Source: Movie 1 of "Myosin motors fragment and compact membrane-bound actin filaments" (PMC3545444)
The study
The authors build a cell-free "minimal actin cortex", in which actin filaments are anchored to a glass-supported lipid bilayer through biotin-neutravidin links, and use TIRF microscopy and modelling to ask how bipolar myosin II filaments (myofilaments) interact with membrane-bound actin.

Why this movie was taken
It is the basic test of the system with myosin. There are no cells. Biotinylated rabbit skeletal muscle actin filaments are labelled with Alexa-488-phalloidin (green), at medium density (0.1 mol% biotinylated lipid). Myofilaments are assembled from purified rabbit skeletal muscle myosin II: 0.3 µM unlabelled, doped with Alexa-647 myosin II (red). The assay buffer holds ATP low (0.1-1 µM) with a regenerating system. Single panel, two-colour TIRF. Images were taken every 200 ms and reduced to 187 frames, about 1.6 s apart, over about 5 min; a clock is printed. The exact moment of myofilament addition is not marked in the caption. Scale bar 10 µm.

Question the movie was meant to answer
Does the membrane-bound actin layer respond to added myofilaments, and if so how, when and where, in relation to the myosin signal?

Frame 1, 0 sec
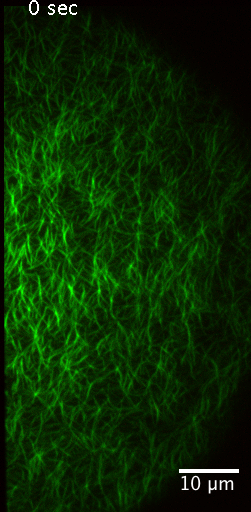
The system is a stripped-down actin cortex with no cells and no actin turnover machinery. Actin filaments, stabilised and labelled by Alexa-488-phalloidin, lie along a supported lipid bilayer, held by biotin-neutravidin links to a small fraction of its lipids. Because those lipids can diffuse, the anchors should confine filaments to the membrane plane yet resist sliding mainly by drag rather than as fixed posts. Muscle myosin II myofilaments carry heads at both ends, so one can bind two or more actin filaments and, using ATP, walk toward their barbed ends. At the low ATP used here, heads should stay bound longer after each stroke, helping a myofilament keep hold. The experiment asks whether such motors merely slide the filaments or reorganise, gather or break them.

At 0 sec the layer looks like an unreorganised starting network: gently curved filaments, many several micrometres long, cross and overlap in a continuous mesh. Brighter strands are probably overlapping or loosely bundled filaments, and small gaps suggest uneven density; the dimming toward the periphery is likely uneven illumination. No distinct Alexa-647 myofilaments are visible on the actin, and no dense actin clusters have formed. A single frame cannot show whether filaments are moving, nor can it give their polarity.

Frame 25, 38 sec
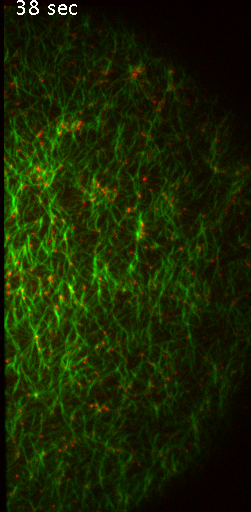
Myofilaments have now landed on the actin, and the first local rearrangement follows within seconds. Through about 24 s the filaments keep nearly the same layout, so without much motor the anchored network is essentially stable. The Alexa-647 signal first rises at 25 s as a diffuse haze, probably myosin arriving in solution. Blurred spots follow while focus is disturbed from about 27 to 33 s, and they sharpen into discrete puncta across the layer by 35-38 s, consistent with myofilaments binding actin.

Binding is widespread but uneven. Several puncta group into small clusters, some over patches that were already actin-rich, where a bipolar myofilament could more easily catch two filaments. Near the centre, one actin strand has become a short, bright segment beside myosin, and neighbouring filaments are rearranged, probably by early sliding and bundling. Most of the mesh is still continuous, without large-scale contraction. The total actin signal is almost the same as before myosin came, so filaments are being moved rather than lost.

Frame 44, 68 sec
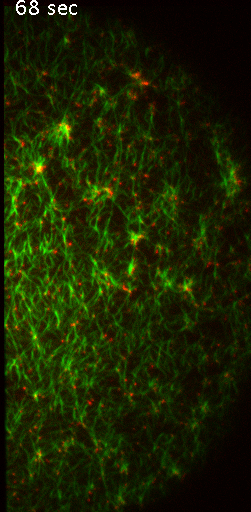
The myofilaments are now pulling the actin layer into many separate foci, so the response is contraction at local sites rather than simple sliding. At the left, loosely grouped myosin puncta draw together within about 10 s into a compact focus rich in both proteins. A neighbouring group follows by 59 s, while a third stays loose, perhaps because it has less actin to pull on.

Filaments radiate from the compact foci like asters, as expected if motors walk toward barbed ends and collect there, though polarity is not visible. Between the two left foci, actin forms a straight bundle about 8 µm long at 59-64 s, suggesting tension. The link is lost between 64 and 65 s and shorter actin bristles from the upper focus, so it probably broke or detached; the frames cannot separate these. The two foci do not spring apart afterwards, so membrane drag or their other attachments must be holding them. Gaps open around the foci, suggesting that actin is drawn in from nearby.

The lower mesh has only small foci and stays largely continuous, but it is not untouched: its long, smooth filaments are giving way to shorter or more bent ones. Breakage or buckling by bound myofilaments could do this without gathering the actin.

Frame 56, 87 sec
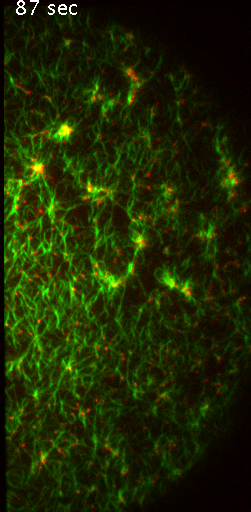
The foci are now coupling to one another, so contraction is passing from single asters to linked clusters. Near the centre, a loose actin strand dotted with myofilaments and a short, thick actin segment beside it join into an arc by about 72-75 s. A taut strand then connects the segment to the focus above by about 77-80 s. To their right, two neighbouring foci draw together into one elongated actin-myosin body. Myofilaments pulling on shared filaments would do this, each focus acting as an anchor for the next, while mesh-poor gaps widen between the strands.

The upper left focus loses most of its bristles and becomes a compact body, probably as its filaments are drawn in, though shortening by breakage would look similar. Near the top, a straight actin bundle stretches from a myosin cluster at 72-78 s, then appears as separate pieces by 81 s. This fits rupture under tension, but slipping apart of overlapping filaments is also possible. Once free of it, the cluster joins its myosin-rich neighbour and an actin piece into one bent chain by about 81-86 s. The lower mesh, despite many bound myofilaments, remains mostly continuous.

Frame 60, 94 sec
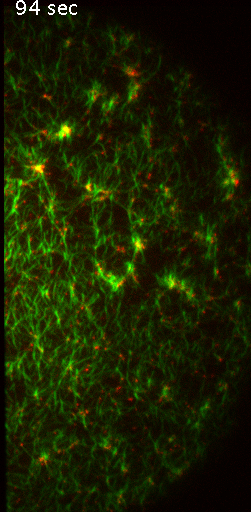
Contraction continues at much the same pace as before, but over these 7 s it mostly tightens existing foci rather than making large new ones. The central chain keeps its links: the curved actin-myosin arc changes little in position, the neighbouring focus stays compact, and a fine strand still runs to it from the myosin-rich cluster above. Attached filaments and drag from the many lipid anchors probably resist the pull, so bound motors need not produce large visible movement in so short a time.

Local remodelling continues. The compact actin segment beside the arc looks looser and more bristled by 94 s, perhaps as its filaments slide apart or splay. Near the top, the bent actin-myosin chain separates into a myosin-rich upper part and an actin-rich lower part, while two actin patches beside it become more distinct. In the lower mesh, one loose myosin-actin group near the left tightens into a small aster by about 89-92 s, so contraction is starting there too, though most of that mesh stays continuous. No filament breakage can be clearly resolved in this interval.

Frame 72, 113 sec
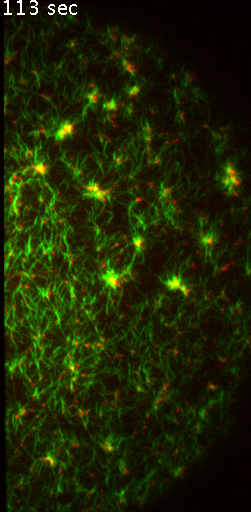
Loose, elongated foci now collapse into compact asters. The central arc shortens slowly until about 103 s, then gathers within roughly 10 s into one actin-rich aster with myosin at its core. The loose myosin-rich group above it also compacts by about 110 s, and the elongated body to the right of the arc rounds up. Myofilaments are probably sliding overlapping filaments inward until the actin is packed around shared motors.

As these foci tighten, the fine strand from the group above to the central aster's neighbour is lost by about 97-101 s, and other strands between them thin into short, wavy pieces. Some links must have slipped, detached or broken, which would release resistance and help the collapse. One curved strand still joins the new aster to its neighbour. Above that neighbour, a filament bundle bends into a hook, suggesting lost tension or compressive buckling.

New coupling forms at the same time: by about 101-104 s a straight actin strand joins the upper left focus to an actin-myosin patch above it. Two small asters also stand in the lowest part of the mesh. The lower-left mesh stays continuous despite bound myosin, so contraction remains local.

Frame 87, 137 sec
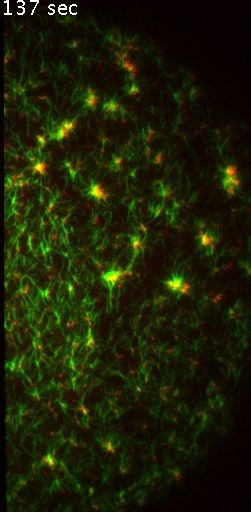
Condensation continues at existing foci, but new links form as well. The two-lobed focus above the central pair pulls together into one compact body by about 121-124 s, then holds its position. Its myosin appears displaced toward one side of its actin, but nearly all myofilaments here, even scattered ones, show the same slight shift (about 0.3 µm), so it comes mainly from the alignment of the two channels and says nothing about filament orientation.

At the upper left, actin draws into a strand joining the two foci that had lost their link earlier, clearest at 121-124 s. By 129-137 s a small actin-myosin focus sits within it, and the upper focus lengthens toward it. That focus also keeps its strand to the patch on its other side, so it is now held from two directions. Myofilaments are probably gathering leftover filaments between the foci, so a lost link need not end coupling.

The central aster keeps its strand to its neighbour and straight actin fibres toward the lower mesh, with little movement, suggesting balanced pull. The hooked bundle fades and sparse areas widen, through gathering, breakage or bleaching. The lower-left mesh has not collapsed, although its filaments now look shorter than at the start.

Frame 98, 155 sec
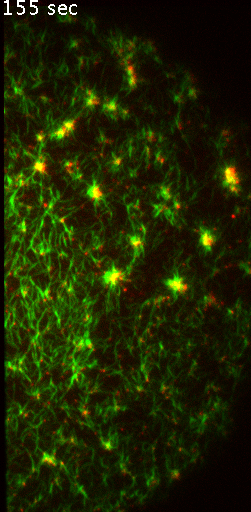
Contraction is now visibly reorganising the upper part of the left mesh, which had stayed continuous. From about 147 s its filaments converge on a small apex with a few myosin puncta, splaying below it like a fan, and this persists to 155 s. The myofilaments are probably zipping neighbouring filaments together from one end. The apex holds little myosin or dense actin, so the fan's many anchored, interconnected filaments may be resisting collapse. Polarity sorting could also produce a fan, but filament ends are not resolved.

Older foci keep condensing. The central aster's myosin-bearing side arm is drawn in between about 148 and 151 s, leaving a rounder body with short actin bristles. Its strand to the neighbour and its straight fibres toward the lower mesh both persist, so it is still tethered while it compacts. Near the top, the separated myosin-rich and actin-rich parts rejoin into one elongated body by about 147-148 s, so that separation was reversible. The lower mesh still shows no wholesale collapse.

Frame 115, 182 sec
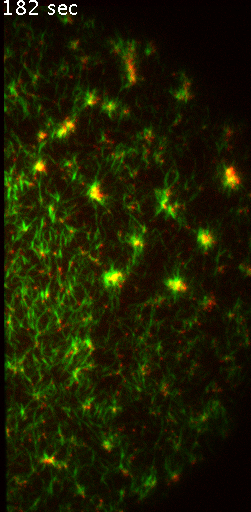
The left fan comes apart instead of collapsing into an aster, so local pulling here shortens or disconnects the network more than it gathers it. From about 159 s the splayed filaments lose their common apex, and by 177-182 s a short, thick actin segment with a myosin punctum near its upper end stands apart from them. Long strands nearby, including a bundle at the mesh's left edge, give way to shorter pieces. With filaments held by many anchors, myofilaments may have buckled and broken them, though sliding apart or unbinding could look similar.

Elsewhere, contraction still succeeds: the loose actin patches right of centre merge into one spiky focus by about 164-172 s, with bent filaments looping above it by 182 s. A small focus between the older asters instead loosens from about 164 s into faint, short filaments as its myosin signal weakens, so weak foci can disperse. Large asters mostly hold position, and the central pair stays linked.

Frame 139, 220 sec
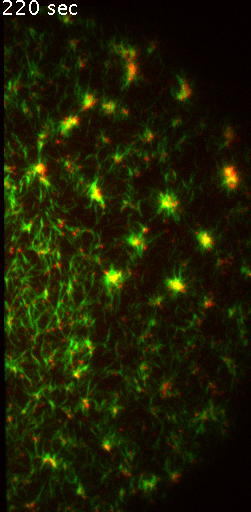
Linked asters now pull on one another: at the upper left, two asters joined by a strand since about 101-104 s draw together. Their separation shrinks from about 6.6 to 4.9 µm between 182 and 220 s, in two bouts near 182-187 s and 201-214 s, mainly because the lower one glides along the link. A compact aster can therefore move bodily, as expected if its anchors are mobile lipids.

The older focus below them captures part of the dismantled fan, so the earlier suggestion that pulling there mainly disconnected the network needs revising: disconnected actin can still be gathered. A thin strand already runs from this focus into the mesh while the thick actin segment loosens by about 201 s. Between 207 and 214 s several filaments converge on the focus like spokes; by 220 s they are short, thick bristles at its base, with sparser actin below. Its myofilaments probably reel these filaments inward, although breakage could also shorten the strands.

Right of centre, the spiky focus rounds into a compact aster by about 195-201 s. The loop above it tightens and one limb lets go, leaving a sharply bent filament. The central pair's strand fades after about 207 s, yet both asters barely move. The lower mesh has not collapsed as a whole, but is breaking up into shorter strands and small foci.

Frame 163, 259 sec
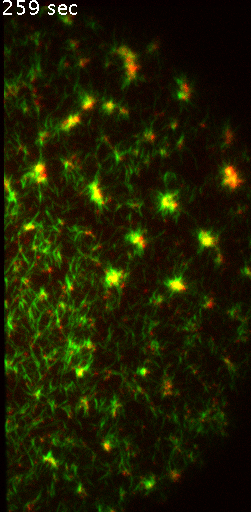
The system is slowing: most large asters only tidy their edges, while myofilaments keep working on the leftover mesh. The joined pair at the upper left closes a little further, from about 4.9 to 4.2 µm by 240 s, and then stops. The aster just above and right of the central one pulls in its myosin-bearing side arm between about 239 and 246 s and becomes rounder. With most nearby filaments already gathered or disconnected, established asters probably have little left to pull on.

In the left mesh, the fan's remaining lattice loosens into shorter, separate strands. A small actin patch at its edge gains myosin by about 252 s, with a curved strand briefly trailing from it, then looks more compact by 259 s. In the lower mesh, a loose actin patch with some myosin condenses into a small, dense focus within about 5 s, between 238 and 243 s. Weak sites can therefore still condense late, possibly because shorter filaments have fewer anchors and less drag. Fragmentation would explain the shortening, but sliding apart or unbinding remains possible. The lower mesh is now less a continuous net than a field of short strands and small foci, without the large, actin-rich asters seen above.

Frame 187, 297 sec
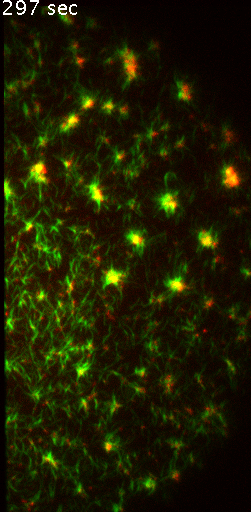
The system ends in a slow, mostly arrested state: the large asters barely move and the network among them changes about as little as before myosin arrived, while myofilaments still rearrange the weaker mesh. In the lower mesh, a patch of splayed actin narrows into a crosswise strand studded with myosin puncta, clearest from about 284 s, and the small focus beneath it becomes a more bristled aster by 297 s. Myofilaments are probably bundling neighbouring filaments there and drawing some toward shared sites. Near the top, the elongated cluster's bent arm straightens into its main body, so older foci can still compact.

A sharply curved filament, bent to a radius of about 0.9 µm, stays attached above the aster right of centre throughout, showing that such bending need not cause immediate rupture. The lower mesh keeps much of its actin outside asters with myosin bound, but as short strands, so binding alone does not ensure gathering. Local connectivity, filament orientation, anchor drag and motor density probably decide the outcome. Shorter strands fit fragmentation, but this movie does not resolve individual breaks. Falling ATP may also limit late movement: in a similar membrane-bound network, clustering ended in a jammed state that fresh ATP reset (PMC7175421).

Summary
Bipolar myofilaments turn a membrane-anchored actin layer into separate actomyosin asters. Until about 24 s, the phalloidin-stabilised filaments hold their layout. Myosin arrives at 25 s, and myofilaments dot the layer by 35-38 s. Between 59 and 87 s they draw nearby actin into foci, some joined by taut strands. From about 103 to 137 s, loose foci collapse into compact asters as several links disappear and the surroundings become sparse. From 38-68 s onward, filaments outside the asters also become progressively shorter or more bent, including in the lower mesh that gathers least.

The left mesh responds later. Its filaments converge into a fan at about 147-155 s, which comes apart by 182 s, and some of its filaments reach an older focus by 220 s. Two upper left asters joined by a strand draw together from about 6.6 to 4.2 µm between 182 and 240 s. By 259-297 s the large asters barely move, while weaker sites still condense.

Myofilaments probably slide overlapping filaments together, with mobile lipid anchors resisting mainly by drag. Bending and breakage may help disconnect the network. Exhausted local actin, balanced pulling or low ATP could explain the slowdown.

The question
Yes: the layer responds by contracting locally into asters. The movie answers whether, when and where clearly, but the mechanism only partly. The mesh is stable before myosin arrives (0-24 s), rearranges within seconds of visible binding (38 s), and forms myosin-containing foci by 68-87 s that compact by 137 s. The large foci all carry myosin, yet many myofilaments sit on mesh that never forms large asters, so binding alone does not predict collapse. Progressive loss of long filaments fits fragmentation, but individual breaks are not resolved here. A companion movie from the same study does show a single filament shortening and coming apart with myofilaments present. In gliding assays, muscle myosin fragments also break phalloidin-labelled actin, faster at low ATP (PMC4995457). There is no myosin-free control over the full time, and possible bleaching limits readings of late actin loss.

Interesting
1. Linked asters can move bodily. One upper left aster glides along a strand toward its neighbour in bouts, while others hold still after losing their links. I am confident of the movement; that motors in the shared strand reel it in is a guess. Cutting such a strand with a laser, or varying lipid mobility, would test whether tension or drag sets the motion. The slight one-sided offset of myosin in many foci is shared by scattered myofilaments across the layer, so it is mainly channel alignment and not evidence of polarity sorting.

2. The lower mesh gathers far less actin than the upper and central network despite bound myosin, although its filaments shorten too. More overlaps and anchors, or too few motors per filament, could set a threshold. Both its brighter left and dimmer right parts lag, so actin density alone may not explain it, though uneven illumination makes density hard to judge. I am confident of the difference, not its cause. Varying actin density, biotinylated lipid and myosin dose separately would test this. Neutravidin might also crosslink filaments, so a monovalent linker would be informative.

3. Filaments shorten across the mesh, while a filament bent to a radius of about 0.9 µm right of centre persists from about 225 s to the end. Breakage may depend on tighter local curvature, loading or anchoring. Shortening is fairly clear; breakage is only probable. Sparsely labelled filaments imaged at full frame rate would reveal cuts and the curvature preceding them.

